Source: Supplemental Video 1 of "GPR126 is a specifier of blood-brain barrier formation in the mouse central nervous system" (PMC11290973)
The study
The authors delete the adhesion G protein-coupled receptor gene Gpr126 in endothelial cells of mouse pups (tamoxifen-inducible Cdh5-CreERT2, called Gpr126iECKO) and test what it does in brain vessel growth and the blood-brain barrier.

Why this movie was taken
It is an in vitro angiogenesis assay. Endothelial cells freshly isolated from the brains of P18 mice were formed into spheroids, placed in a 3D collagen matrix and stimulated with VEGF (80 ng/mL) and FGFb (50 ng/mL). Left: WT; right: Gpr126iECKO. The lower strips magnify the white boxes. Greyscale phase-contrast, widefield time-lapse, 20x objective, no fluorescent marker; one frame every 30 min for 48 h. No clock is printed. White arrows and arrowheads were added by the authors to point out selected cells. Scale bars are unlabelled; the matching figure gives 40 µm, but it is unsure that this holds for all bars here.

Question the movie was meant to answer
How do endothelial cells at the edge of the spheroids behave over time in the collagen, and does this differ between the two genotypes?

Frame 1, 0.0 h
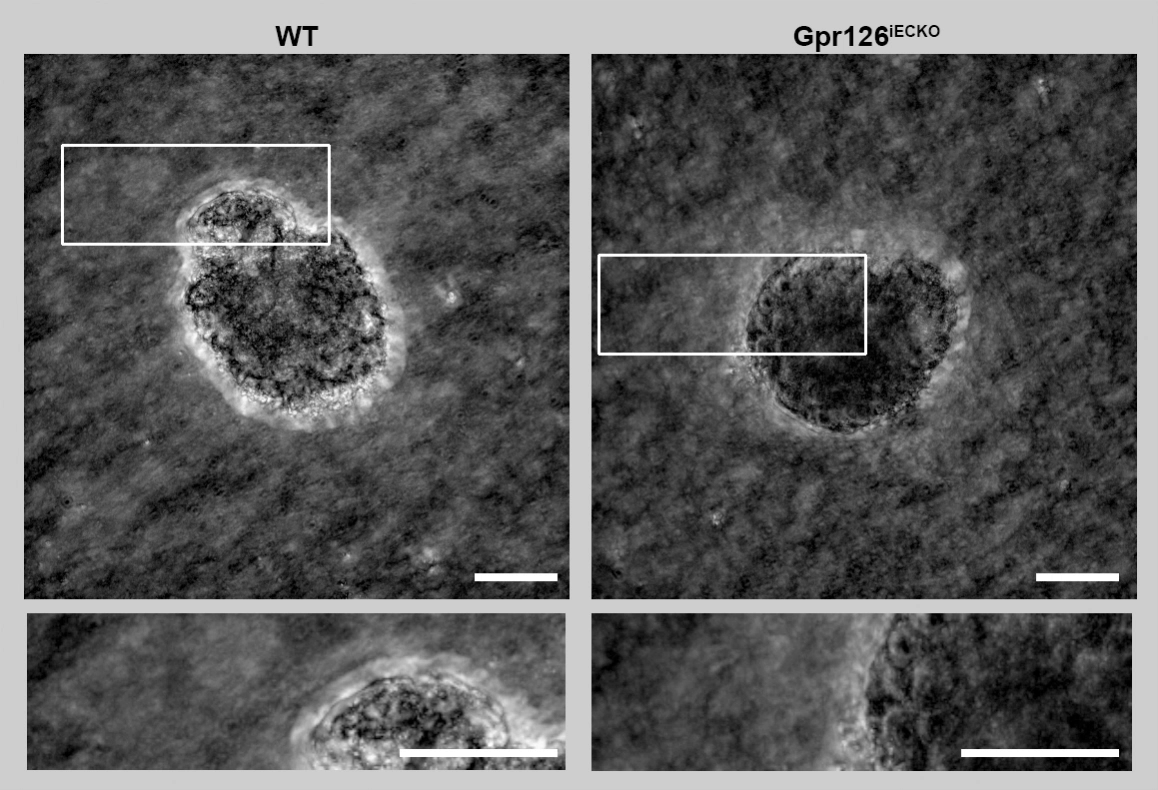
Each spheroid is a packed ball of mouse brain endothelial cells, taken out of their vessels and surrounded by collagen instead of a basement membrane, flow and pericytes. In sprouting angiogenesis generally, VEGF acting through VEGFR2 makes some edge cells into leading tip cells, which extend protrusions, grip collagen through integrins and open a path with proteases. Followers stay attached through VE-cadherin junctions, and FGF supports survival, division and migration. A sprout therefore needs both invasion and cohesion: cells that lose their neighbours migrate singly rather than build a vessel. GPR126, an adhesion receptor known from other work to bind matrix proteins such as collagen IV and laminin-211, could plausibly affect either; the comparison asks what edge cells do without it.

At this starting point neither genotype has visibly invaded. Both spheroids are compact with closed margins, and no sprout or elongated cell crosses into the collagen; the bright rim is largely a phase halo, not a layer of protrusions. The WT spheroid carries a smaller lobe, probably an aggregate not fully merged, and the Gpr126iECKO spheroid has a shallow notch. These are starting differences between two individual spheroids and cannot yet be assigned to the gene.

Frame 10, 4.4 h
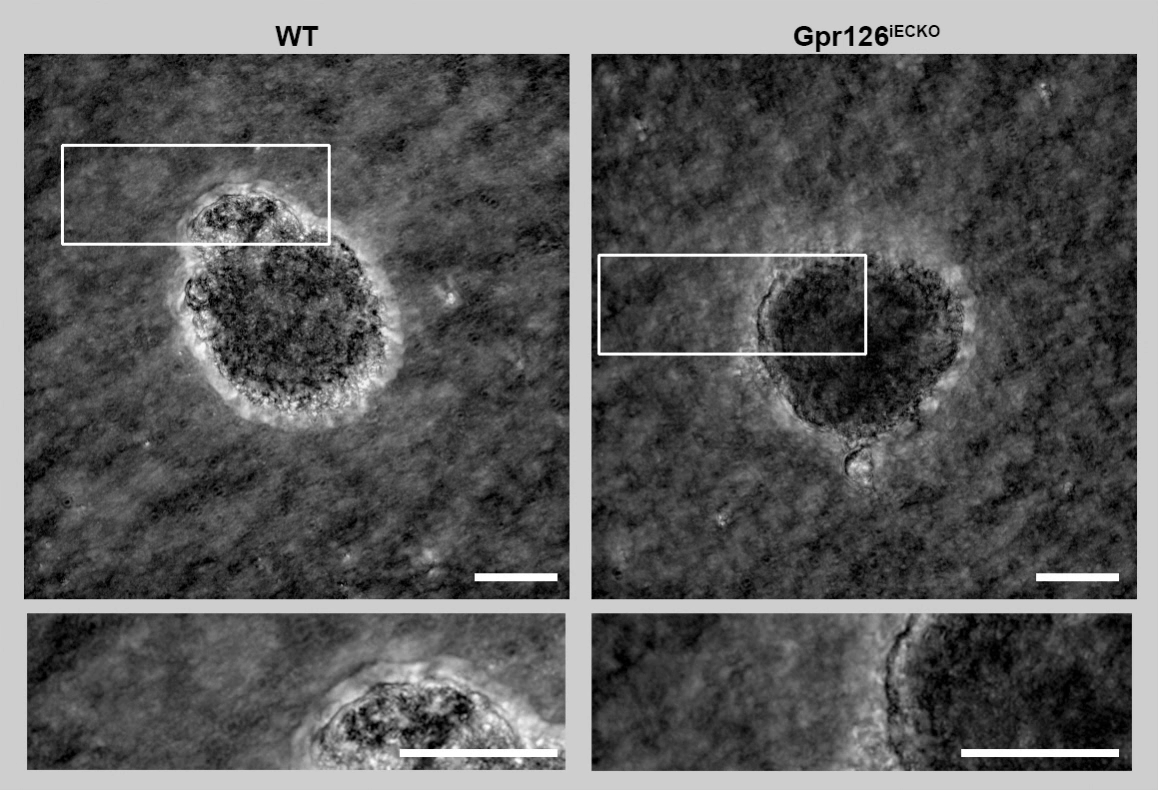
Both spheroids are still mostly consolidating, but one edge cell of the Gpr126iECKO spheroid is now being pushed into the collagen. At the lower pole the edge begins to bulge at about 3 to 4 h, and within roughly half an hour a rounded, bright-centred body stands out, still touching the spheroid. It is probably one cell or a large bleb pushed out by cortical contraction. A tip cell would be expected to extend thin, matrix-gripping processes, and none is visible, so this could be early invasion, or a loosely attached or dying cell being expelled; whether it elongates or stays round should help decide.

Elsewhere the mutant cells draw together: the notch becomes shallower and the left edge pulls slightly inward behind a smooth contour. This probably reflects junction tightening and actomyosin tension. The WT spheroid loses some visible cell outlines and keeps its lobe, with no cell leaving. One early protrusion in one spheroid does not establish a genotype effect.

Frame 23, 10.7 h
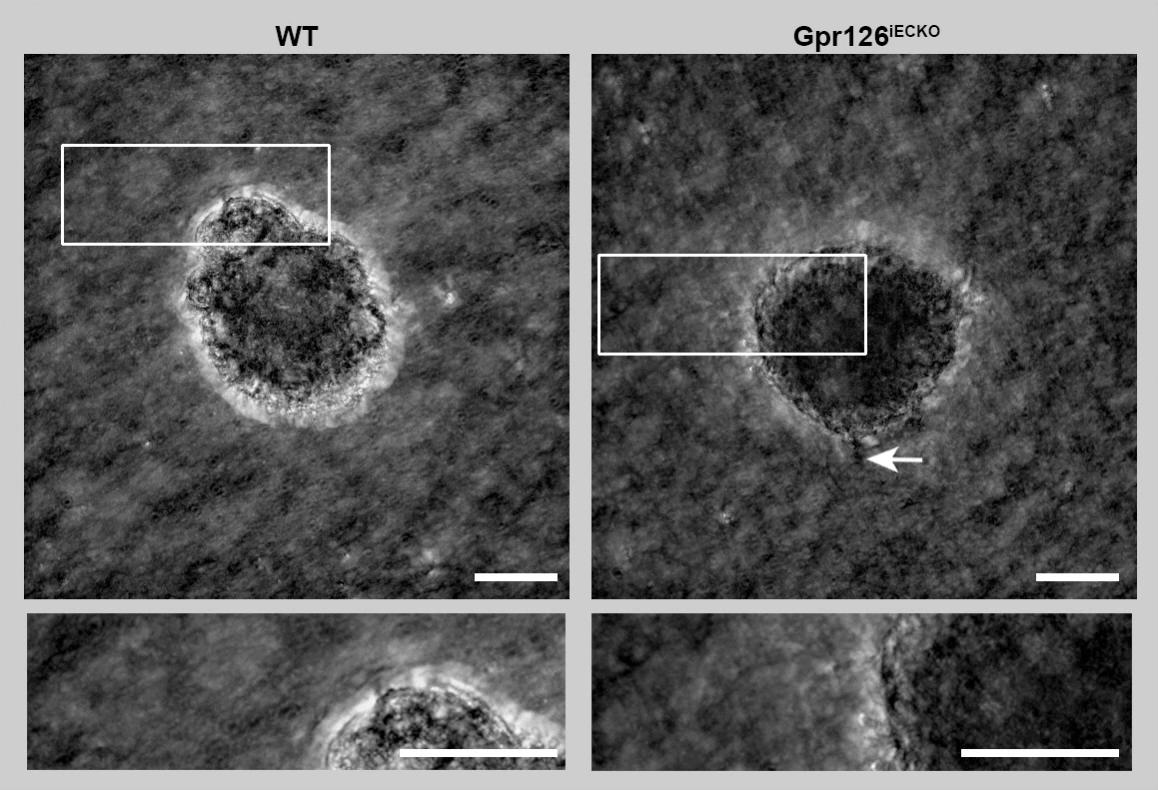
Edge cells of the Gpr126iECKO spheroid are now probing the collagen at several sites, mostly with protrusions that do not last. The rounded body at the lower pole is gone by 5.3 h, more likely a transient bleb or a cell drawn back in than an invader, though it could have left the focal plane. At 5.3 h a straight process, close to a scale bar long, slants off the top of the spheroid; it is fainter at 5.8 h and lost by 6.3 h, too brief for a lasting grip. From about 7.8 h a pointed process grows at the lower pole, briefly shoots out a long thin extension at 9.2 h, and still holds a short projection at 10.7 h beside the arrow. Its persistence suggests a grip on collagen, probably through integrins and actin, as in an early tip cell. On the left edge fine spikes reach outward between about 7.8 and 9.7 h, then largely fade, and from 9.7 h a spiky tuft rises at the upper right margin.

The mutant's notch has filled as its cells round up together. WT cells also keep compacting, and their lobe blends further into the main mass, but none visibly invades. The mutant's lead is small, and its arrowed cell remains attached.

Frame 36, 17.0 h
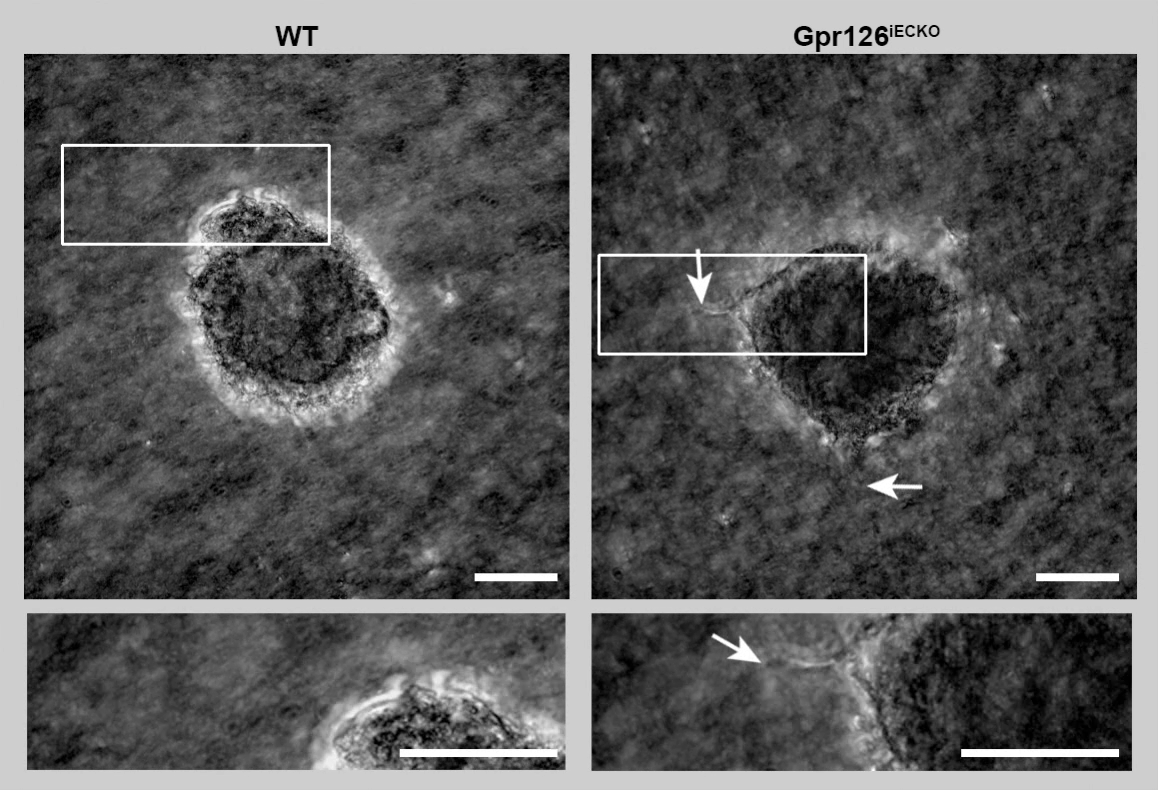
Gpr126iECKO edge cells have moved from brief probing to sustained invasion, clearest on the left edge. There, where earlier spikes faded, a faint process appears between about 11 and 12.6 h and stays short until 15 h. It then lengthens quickly, and by 17 h is a thin thread about half a scale bar long. Its base broadens into a cone, and the once-rounded margin is drawn to a point, which suggests that the leading cell has gripped collagen and is pulling on neighbours still joined to it, as a tip cell would. At the upper right the spiky tuft grows until about 12.6 h, then gathers by 14.5 to 15 h into a bright, compact body that stays against the margin, probably one cell that has moved out of the ball. At the lower pole fine lines fan out near 13.6 h and again at 15.5 to 16.5 h, either filopodia or collagen fibres aligned by traction, without steady advance.

The left leader still appears attached, so this is so far sprouting rather than single-cell escape. WT cells keep merging their lobe, but at about 16.5 h a first short, faint spike crosses their lower margin, so they too have begun to probe, only later.

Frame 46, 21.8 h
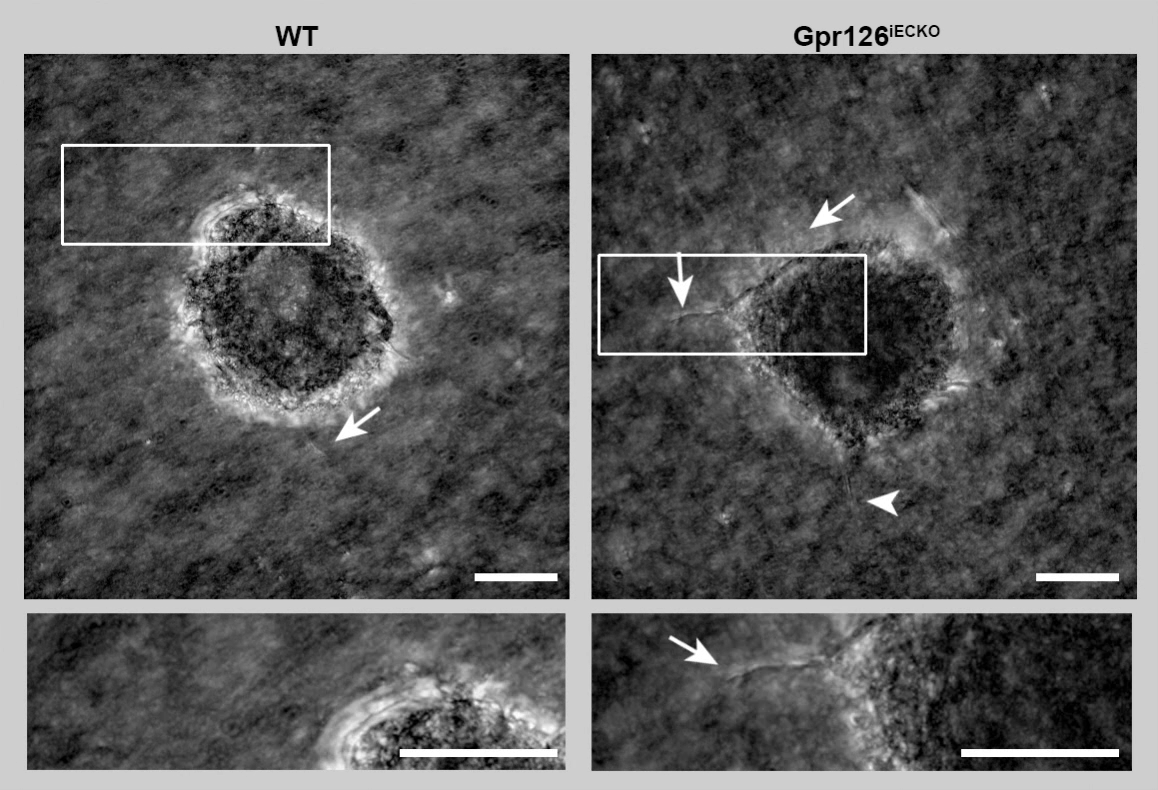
Invasion in the Gpr126iECKO spheroid is spreading to more edge cells while the left leader keeps advancing, and a WT cell is now starting too. The left mutant leader extends steadily, gaining roughly a quarter of a scale bar in five hours, and stays joined to a drawn-out cone of margin, consistent with cycles of adhesion and traction. At the upper right, the bright body that had stayed against the margin since about 15 h stretches at 20.4 to 21.8 h into a long, straight rod, as a migrating cell pulling itself along a fibre might. A spike also stands out at the lower right from 20.8 h, and the authors mark a faint site at the top; whether these anchor or fade is still open.

At the lower pole a thin, straight process appears at 21.3 h with only a tenuous link to the spheroid. The authors switch there from an arrow to an arrowhead at 21.8 h, which in their legend marks a retracting cell.

In WT, the short spike at the lower edge is clear by 17.5 h and persists, slightly longer, under an arrow from 19.9 h. WT cells may therefore be slower or less frequent invaders rather than unable to respond to VEGF and FGF.

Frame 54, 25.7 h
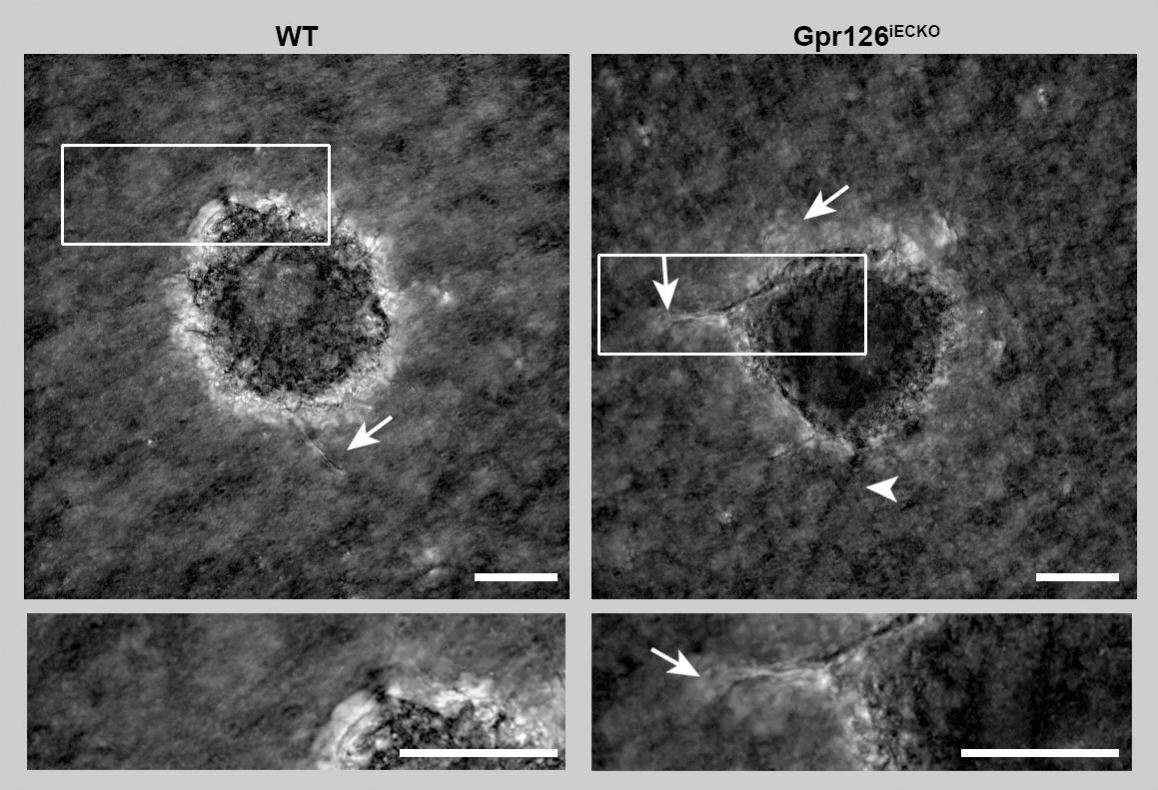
A WT edge cell has now clearly entered the collagen, so cells with GPR126 can respond to VEGF and FGF, at least in this spheroid, but start later. The faint WT projection is a distinct thin process by 24.2 h. By 25.7 h it reaches most of a scale bar from the lower margin and still appears joined to it, as an anchored tip cell's would.

In the Gpr126iECKO spheroid, invasion is now uneven. The left leader gains only slightly, while its base becomes more defined and the adjoining margin stays taut. Effort may have shifted from extending to pulling, or neighbours may be moving into the stalk. At the upper right the stretched, rod-shaped body rounds up by 22.8 h and is spiky again by 24.2 h, close to the margin, so that cell has changed shape without moving away. The lower-right spike is lost by about 22.3 h, so it was exploratory, whereas a new spike emerges beside the lower pole by 25.2 h. The thin process below that pole fades, and later only short processes near the margin remain, with the arrowhead placed closer in, as expected if it retracted, although loss of focus could add to this.

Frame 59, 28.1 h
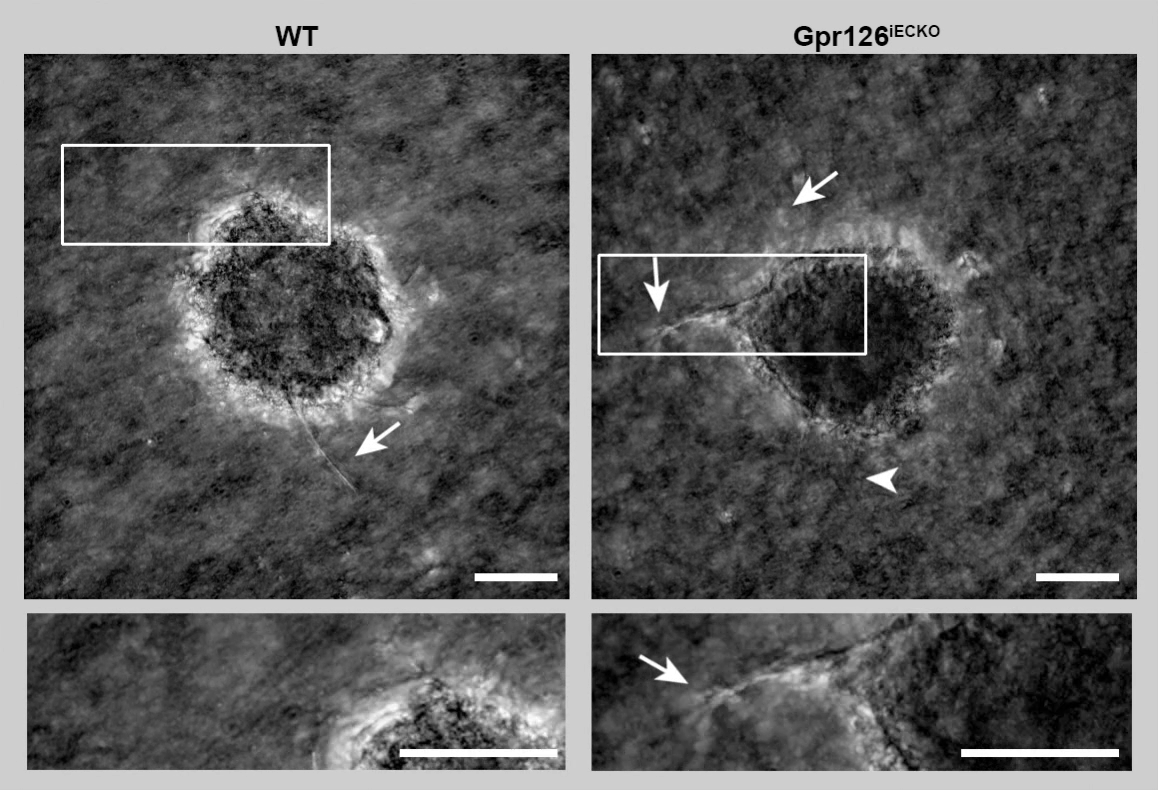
WT edge cells are now joining the invasion at more than one site, while the Gpr126iECKO spheroid keeps its main leader but gives up ground at the lower pole. The WT leader gains about a quarter of a scale bar and becomes a straight, continuous thread back to the margin, as expected of an anchored tip cell under tension. A second, curved WT process appears at the lower right by 27.2 h and persists. At the upper edge, a rounded body at 27.2 h is followed by a spike at 27.6 h that soon shortens, so that one is still only probing.

The mutant left leader advances little, but its tip bends and forks from about 27.2 h, probably testing new collagen contacts while its base stays drawn out. The lower pole, pointed at 25.7 h, rounds up by about 27.2 h, and the spike beside it is lost. Those cells probably lost their grip and recoiled, although a leader could have left unseen out of focus; the arrowhead now marks no clear cell.

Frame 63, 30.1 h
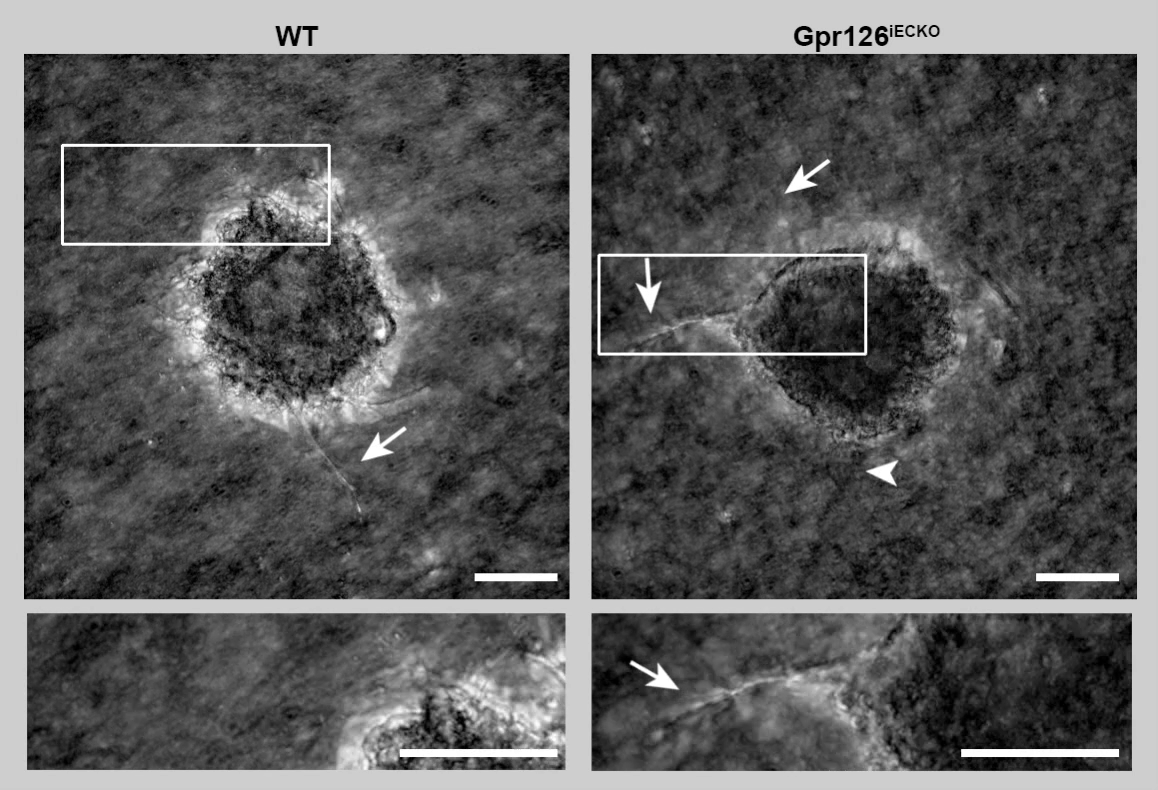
WT edge cells are keeping one firm hold in the collagen and testing others, while the main Gpr126iECKO leader is becoming a slimmer strand with a less broadly drawn-out base. The WT leader gains about a quarter of a scale bar, nearly all by 29.1 h, then pauses with a bright tip, probably while it forms new adhesions. Its lower-right neighbour fades at 28.6 h, surges outward by 29.1 h and then partly shortens, as repeated extension and retraction would produce. The upper WT spike lengthens until 29.6 h but has largely faded by 30.1 h, when a new bulge appears farther along that edge.

The mutant leader's fork is gone by 28.6 h, probably because one branch found better grip, and the remaining thread reaches slightly farther. The leader stays joined to the spheroid, but its broad cone narrows as the spheroid rounds up. Neighbours may be recoiling as tension or adhesion between them changes; the movie does not show whether this precedes separation. The bright body at the upper right slides along the margin toward the right side and by 29.6 to 30.1 h stretches into a dark rod running along the edge. It is probably the same cell that has changed shape there since about 15 h, now crawling around the spheroid rather than into the matrix.

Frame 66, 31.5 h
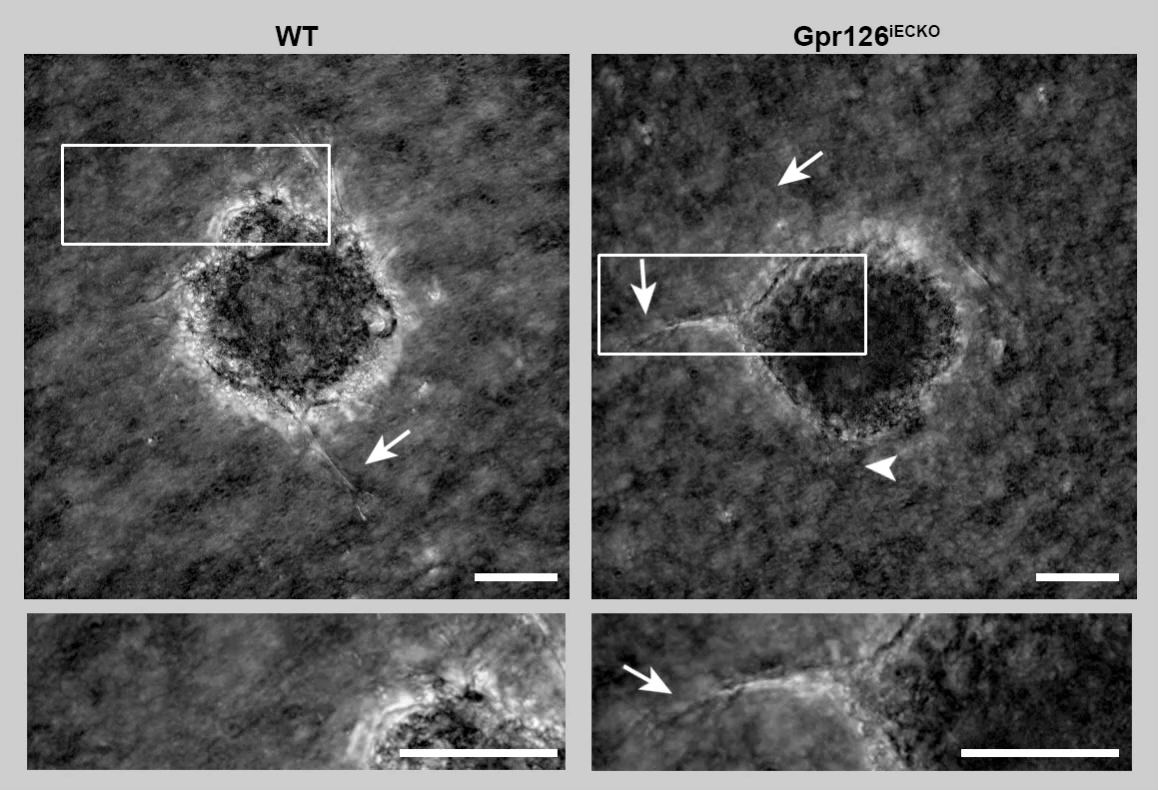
WT edge cells now open a stronger front at the upper margin while losing the continuous process at the lower right. The upper bulge becomes a tuft of processes by 30.5 h, then long, straight spikes by 31.0 h that are still present at 31.5 h, straight as if under tension, though whether they hold is open. A shorter process also appears on the left margin.

The lower-right process loses its visible link by 30.5 h, leaving a short body in the collagen that shrinks to a faint remnant by 31.5 h. A WT cell may have separated, or a thin link may have retracted or left focus. The main WT leader barely advances, but its tip splits from 31.0 h, probably testing new contacts while its shaft stays attached.

The Gpr126iECKO leader stays joined and still creeps outward: its outer thread is faint but reaches about 0.15 of a scale bar farther by 31.0 h, while the part near the spheroid remains distinct. Invasion there is slow rather than stopped. At the upper right the dark rod-shaped cell is longest at 31.0 h, then shortens and shifts back along the margin by 31.5 h, so its crawl around the spheroid reverses.

